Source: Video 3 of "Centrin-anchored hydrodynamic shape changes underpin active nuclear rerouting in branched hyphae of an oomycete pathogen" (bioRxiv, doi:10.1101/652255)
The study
The authors use live confocal imaging to study nuclei in the oomycete plant pathogen Phytophthora palmivora, whose hyphae are tubes without cross-walls that hold many nuclei. They film it during plant infection and in axenic culture.

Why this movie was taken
It is part of the basic description of nuclei in hyphae infecting a living Nicotiana benthamiana leaf. The transgenic strain LILI-td-NT (isolate LILI background) expresses cytoplasmic tdTomato (red, fills the hyphae) and nuclear-localised mTFP1 (cyan, marks pathogen nuclei). Magenta is plastid autofluorescence from the plant. No drug treatment is mentioned. Single panel, opening with a title card. Frames are 6.6 s apart; the printed clock reads 158.4 s at frame 24. Scale bar 20 µm. The legend says the hyphae are differentiating haustoria (feeding structures formed in plant cells), but does not point any out in this view.

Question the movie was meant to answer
What do the position and shape of individual nuclei do over time in hyphae inside the leaf, and is it the same in different hyphae?

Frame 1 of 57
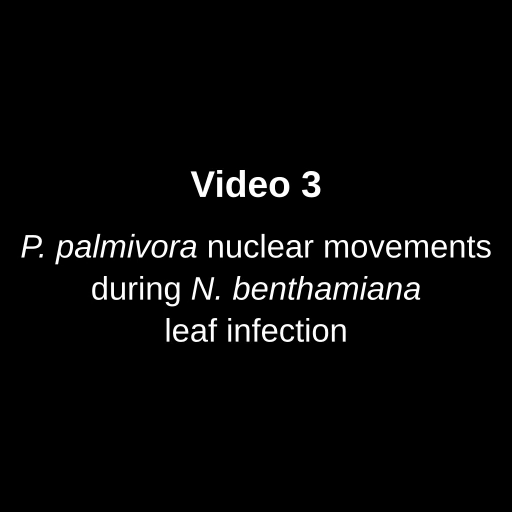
Phytophthora palmivora, an oomycete, invades leaves as branching hyphae that lack cross-walls, so many nuclei share one continuous cytoplasm. In Phytophthora generally, hyphae grow between plant cells and push haustoria into some of them; each haustorium stays wrapped in a host-derived membrane and serves in effector delivery and probably nutrient uptake. Nuclei in such a tube have no partitions to hold them, so their spacing must come from a balance of forces. In other filamentous organisms, microtubules and their motors, actin and bulk cytoplasmic flow toward growing tips all move nuclei, and nuclei can stretch when pulled or squeezed through narrow passages. Which of these acts here is open.

In this strain, tdTomato fills the cytoplasm and outlines the living hyphae, mTFP1 marks each pathogen nucleus, and plastid autofluorescence locates the Nicotiana benthamiana cells. At 6.6 s sampling, shared drift of many nuclei in one hypha would suggest flow, whereas neighbours moving independently or in opposite directions would favour cytoskeletal transport. Differences between hyphae would suggest local control.

The infection's state cannot yet be read: this frame is only a title card, which announces nuclear movements but shows no hypha, nucleus or plant cell.

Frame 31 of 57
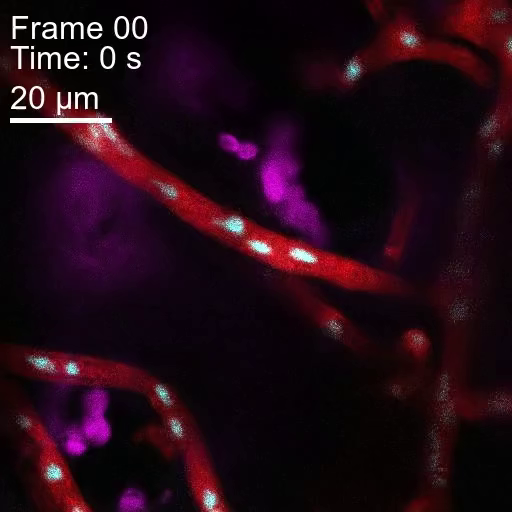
The pathogen has ramified among the leaf cells and carries many nuclei in each hypha, with no visible partition between them. This is time zero, so it shows an arrangement and not yet any movement. tdTomato fills smooth tubes about 6 µm wide, and host plastids still fluoresce beside them, compatible with living plant tissue but not proof of it.

The mTFP1-marked nuclei are unevenly spaced and differ in shape. In the central hypha, two are compact ovals aligned with the tube, while two neighbours taper into tails pointing the same way along it. The hyphae are wider than these nuclei, so squeezing alone is an unlikely cause. Local pulling by microtubule motors, or drag during transport, could draw out such tails; a nucleus moving during the scan could also look smeared. Nuclei in the lower hyphae are mostly rounder or short ovals, hinting at different forces between hyphae. Whether tails lead or trail must await later frames.

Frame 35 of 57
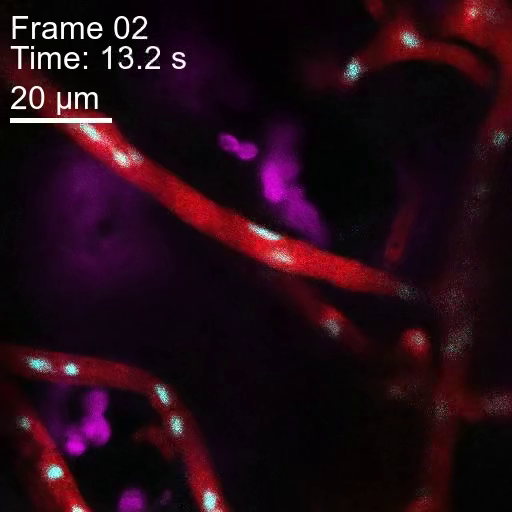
The pathogen is moving its nuclei along some hyphae while holding them in place in others of the same network. In the central hypha, the nuclear group advances toward the junction with the out-of-focus hypha. By the simplest matching, four nuclei all travel about 16 µm in the first 6.6 s, roughly 2.5 µm/s, as if carried as one block. One extra nucleus appears among them and some change shape, so identities are uncertain. The three leading nuclei then leave view or focus by 13.2 s, while of the two behind them the one near the wall slows to about 4–5 µm and the other hardly moves; a nuclear-free stretch remains upstream.

The tails seen at time zero therefore probably trailed, as expected if nuclei are pulled from the front or dragged. Yet the slowed nucleus near the hyphal wall is also drawn out, so shape does not simply report speed.

Nearly equal first steps fit bulk flow better than independent motors. The unequal advance that follows suggests that tethering, intermittent motor transport or slower flow near the wall is added to it. Nuclei in the lower hyphae barely shift, arguing against stage drift and for local control. The blurred nuclei across the junction also rearrange.

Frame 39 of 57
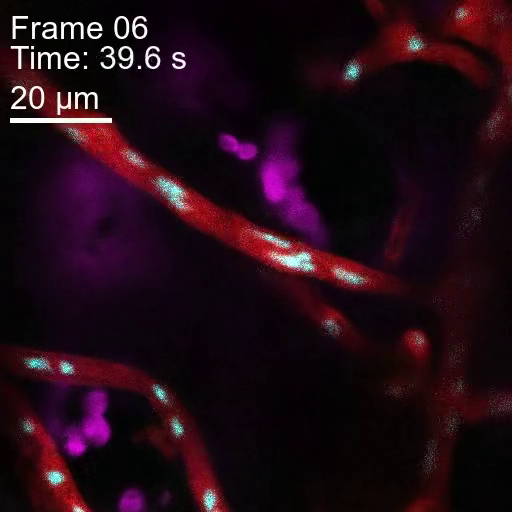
The central hypha is still sending nuclei toward the junction, and the stretch that was empty has refilled. By 26.4 s a chain of mTFP1-marked nuclei had come down from upstream, at roughly 1–2 µm/s by the simplest matching, and bunched beside the two slow nuclei. One nucleus now lies well beyond that bunch, while the nucleus along the wall has crept only about 2 µm in 26 s. The merged bright patches are probably overlapping nuclei rather than fusion or division.

Fast and nearly stationary nuclei thus share one short length of tube. That weakens uniform bulk flow and favours intermittent motor pulling, with some nuclei anchored, perhaps at the cortex, although flow past a tethered nucleus would look similar. The wall nucleus stays stretched while almost still, so tension or tethering could shape it without rapid travel.

Nuclei in the lower hyphae shift by about a micrometre or less, so transport remains hypha-specific.

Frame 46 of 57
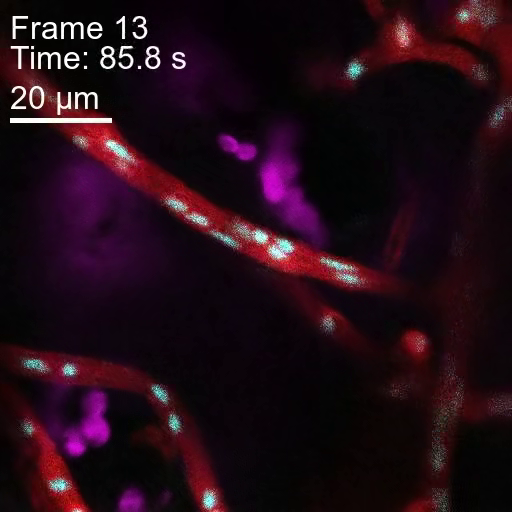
The central hypha moves its nuclei in surges rather than steadily. The file keeps advancing toward the junction, fed from upstream, but slows: from 72.6 to 79.2 s most nuclei barely shift, then by 85.8 s several, including the leading pair, advance roughly 4–5 µm together. Crowding makes identities approximate. This near-synchronous pause and restart means bulk flow deserves more weight than my last note gave it, though motors regulated along the hypha could look similar. Many nuclei are now shorter ovals, consistent with less drag or pulling, yet a few remain thin.

The arched upper branch exchanges nuclei one at a time. One nucleus stays until 59.4 s, then travels about 14 µm in steps toward the neighbouring hypha by 85.8 s, while the nucleus behind it hardly moves. Meanwhile a different nucleus comes into focus in the short side branch at 79.2 s and by 85.8 s has moved about 4 µm down it toward the vacated place, with the departing nucleus still visible far along the arch. Selective motor capture, or anchoring of the nucleus left behind, would explain such individual traffic; local flow through the side branch is also possible.

Nuclei in the lower hyphae still shift by no more than about 2 µm, so they remain held or undriven.

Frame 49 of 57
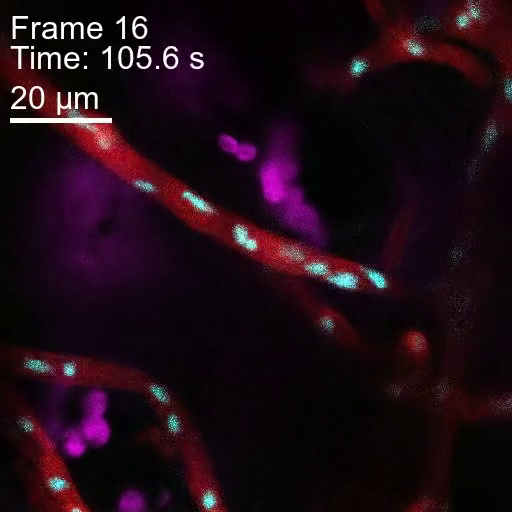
The central hypha resumes nuclear transport and speeds up, so the restart at 85.8 s grew into a surge. Most of its nuclei advance about 4 µm by 92.4 s and roughly 4–7 µm by 99.0 s. By 105.6 s the crowd has thinned, with leading nuclei probably gone toward the junction, and the simplest match for one elongated nucleus is about 14 µm in a single interval.

Speed also varies across the tube. A few nuclei near the upper wall advance only 1–2 µm while neighbours at their side move about 4 µm and overtake them. Flow slowed at a wall would do this, but a thin nucleus along the opposite wall keeps pace with the group, so wall drag alone is not enough. Selective cortical tethering or motor tracks along one side may add to the flow. The elongated nucleus keeps its shape while slow and then fast, so stretch does not report speed.

In the arched branch, the nucleus arriving from the side branch moves about 3 µm by 92.4 s into the place the departed nucleus had occupied, and then stops there. The site is thus refilled by a newcomer, as if nuclei are caught or held at this branch point. The rear nucleus creeps only about 1 µm. Nuclei in the lower hyphae stay put.

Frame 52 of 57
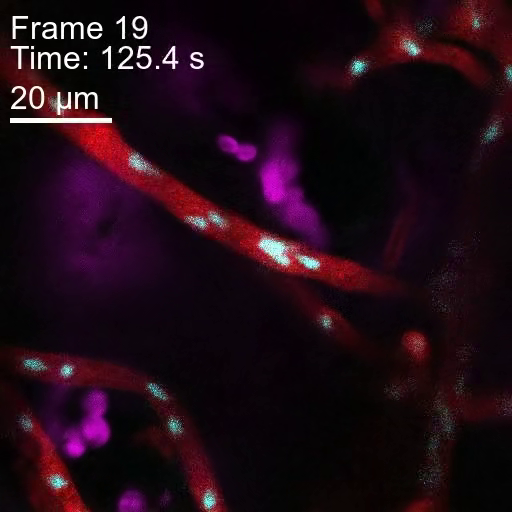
The central hypha continues to pass nuclei toward the junction, while individual nuclei switch between running and holding. By the simplest matching, several advance about 8–9 µm by 112.2 s, then mostly 3–6 µm per interval, so the surge eases. A curved bright patch apparently resolves into two side-by-side nuclei, supporting overlap rather than fusion. One of that pair then stays near the lower wall while its partner moves about 4 µm ahead. Farther upstream, another lower-wall nucleus almost stops after 118.8 s as its neighbour advances about 5 µm.

Earlier laggards lay along the upper wall, so my suggestion of tracks on one side weakens. Reversible cortical tethering or motor switching, perhaps superimposed on flow, fits better, although slower flow near walls could contribute.

By 125.4 s the stretch nearest the junction is empty, and more blurred nuclei occupy the connecting hypha beyond, plausibly including departures. Nuclei in the lower hyphae still hold, and the two in the arched branch barely shift, so transport remains local.

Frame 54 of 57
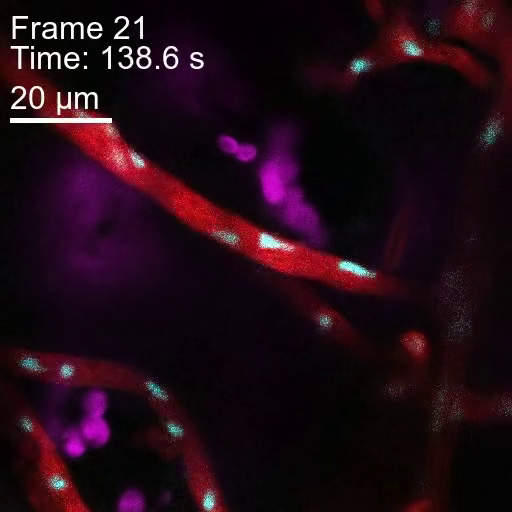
The central hypha accelerates its nuclear transport again and largely clears the crowd near the junction. By 132.0 s the simplest matching gives about 9–10 µm for the leading nucleus and for one upstream. By 138.6 s another upstream nucleus has advanced about 12 µm, and one along the upper wall may have covered about 20 µm (3 µm/s). Its taper, pointing ahead before and after, supports that match, although crossing paths leave it uncertain. At least three nuclei have left the crowd, most likely toward the junction, while new ones arrive behind.

The lower-wall nucleus that had stopped stays held through 132.0 s while its former neighbour runs ahead into the crowd and the tapered nucleus draws nearly level with it. By 138.6 s the tapered nucleus has passed and the held one has advanced about 8 µm. Such a release supports reversible tethering or motor re-engagement, though a stronger flow could also sweep it free.

In the connecting hypha, the blurred nuclei downstream mostly disappear while others occupy the stretch near the junction, so transport, or movement out of focus, continues there. Nuclei in the lower hyphae and arched branch shift by about a micrometre or less, so control remains local.

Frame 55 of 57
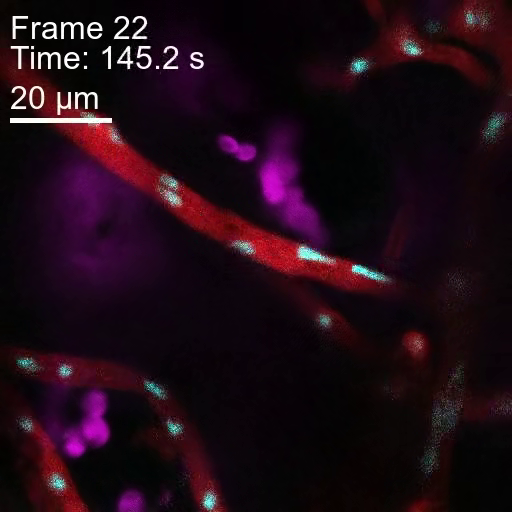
The central hypha keeps driving nuclei toward the junction, but each at its own pace. By the simplest matching, the leading nucleus slows to about 3 µm in this interval while the one behind advances about 8 µm and closes on it. A lower-wall nucleus moves about 4 µm. Upstream, two nuclei travel roughly 8–14 µm to lie side by side, whereas two along the upper wall shift only 1–2 µm. Wall drag on a flow could explain the laggards, but unequal speeds among the others fit switching motors or transient tethering.

The two foremost nuclei are blunt behind and tapered ahead. My early reading that tails trail therefore does not hold generally: a leading taper suggests pulling from a front attachment, probably by microtubule motors, though shear could also shape it.

In the connecting hypha, blurred nuclei shift away from the junction by perhaps 10 µm, suggesting onward transport. Nuclei in the lower hyphae and arched branch hold within about a micrometre.

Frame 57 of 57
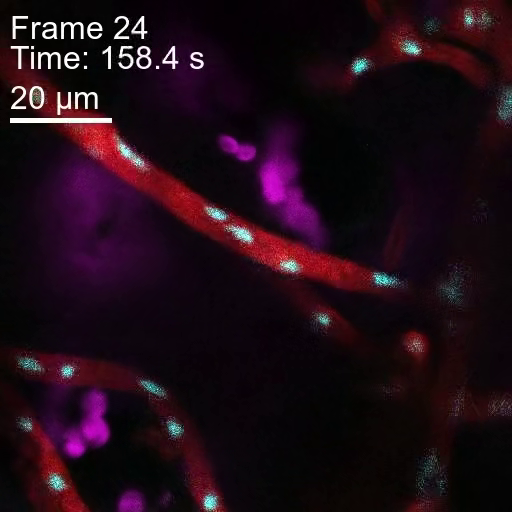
The central hypha keeps delivering nuclei to the junction, now in a more even procession. By the simplest matching, most advance about 5–9 µm per interval. The leader fades at the junction by 151.8 s and a blurred nucleus brightens in the connecting hypha by 158.4 s, so it probably crossed.

The lower-wall nucleus travels a steady 5 µm per interval, and the side-by-side pair becomes a file as one moves about 10 µm and its partner about 5 µm. Bulk flow may carry the whole group, with motors or transient tethering setting individual speed. The nucleus behind the leader stays tapered ahead, consistent with frontal pulling.

Beyond the junction, blurred nuclei shift onward, while one near the arched branch moves about 5 µm the opposite way, if it shares that hypha. Nuclei in the lower hyphae and arched branch still hold within about a micrometre. This network thus controls nuclear movement hypha by hypha, although the driving force remains unproven without inhibitors or a cytoskeletal marker.

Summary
Phytophthora palmivora hyphae lack cross-walls, so their nuclei share cytoplasm and must be moved or held by local forces. At time zero the network carries unevenly spaced nuclei, some compact and some tapered. The central hypha then transports them toward its junction, starting with a nearly uniform step of about 16 µm in 6.6 s (2.5 µm/s, simplest matching) and refilling from upstream by 26.4 s. Transport nearly pauses at 72.6–79.2 s, restarts by 85.8 s, surges through about 105.6–112.2 s, eases, surges again by 132–138.6 s (up to about 3 µm/s) and becomes more even by 158.4 s. Nuclei within this one tube overtake, stall and restart. Those in the lower hyphae stay within about 3 µm of where they began. The arched branch exchanges single nuclei: one leaves after 59.4 s, and another enters from a side branch and takes its place by 92.4 s, so an unchanged pattern can hide turnover.

Bulk flow combined with motors or reversible tethering fits best, but the movie does not prove it.

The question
Individual nuclei do not behave alike, and hyphae differ. In the central hypha, nuclei move mainly one way in stop-and-go bursts, whereas lower-hypha nuclei hold position (compare frames 35, 49, 54 and 57). Shapes range from ovals to tapered or stretched forms. Tapers can lead or trail, and elongated nuclei can be fast or nearly still, so shape does not simply report speed. Even a held nucleus at a bend in a lower hypha reorients and lengthens by about 1 µm.

The movie answers this clearly for differences between hyphae, but only partly for individual histories: 6.6 s sampling, crowding and focus loss blur identities, and scanning may distort fast nuclei. It does not identify the driving force. The same study reports that in axenic culture the microtubule drug benomyl cut stretched, independently moving nuclei from 42% to 14%, while most nuclei followed passive trajectories. That makes microtubule-dependent holding on top of flow plausible here, but it was not tested in this leaf.

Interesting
1. Neighbouring nuclei in the central hypha can run and stall side by side (frames 39, 49 and 52), yet at other times step almost together (0–6.6 s and 105.6–112.2 s). This suggests flow with reversible tethering or motor switching, although slower flow near walls could contribute. I am moderately sure of the unequal motion, less of the cause. Faster imaging with inert tracer particles and a microtubule or actin marker, followed by inhibitors, would separate flow from pulling.

2. Some moving nuclei taper ahead and are blunt behind (frames 54–57). One along the upper wall appears to keep a leading taper from about 118.8 to 151.8 s while its steps vary from about 4 to 20 µm. Pulling from a front attachment could do this; shear or scan smear could too. Confidence is low to moderate. Labelling centrosomes and the nuclear envelope, and reversing the scan direction, would test it.

3. A rounded body beside the junction, about 5 µm across, holds an mTFP1 signal throughout and tails off into a fainter stalk. Its width matches a hypha, whereas the finger-like haustoria in the companion leaf movie are slimmer, so a hypha or branch turning out of the focal plane is more likely than a haustorium. Confidence is low to moderate. A z-stack with a host plasma-membrane or extrahaustorial marker would decide.

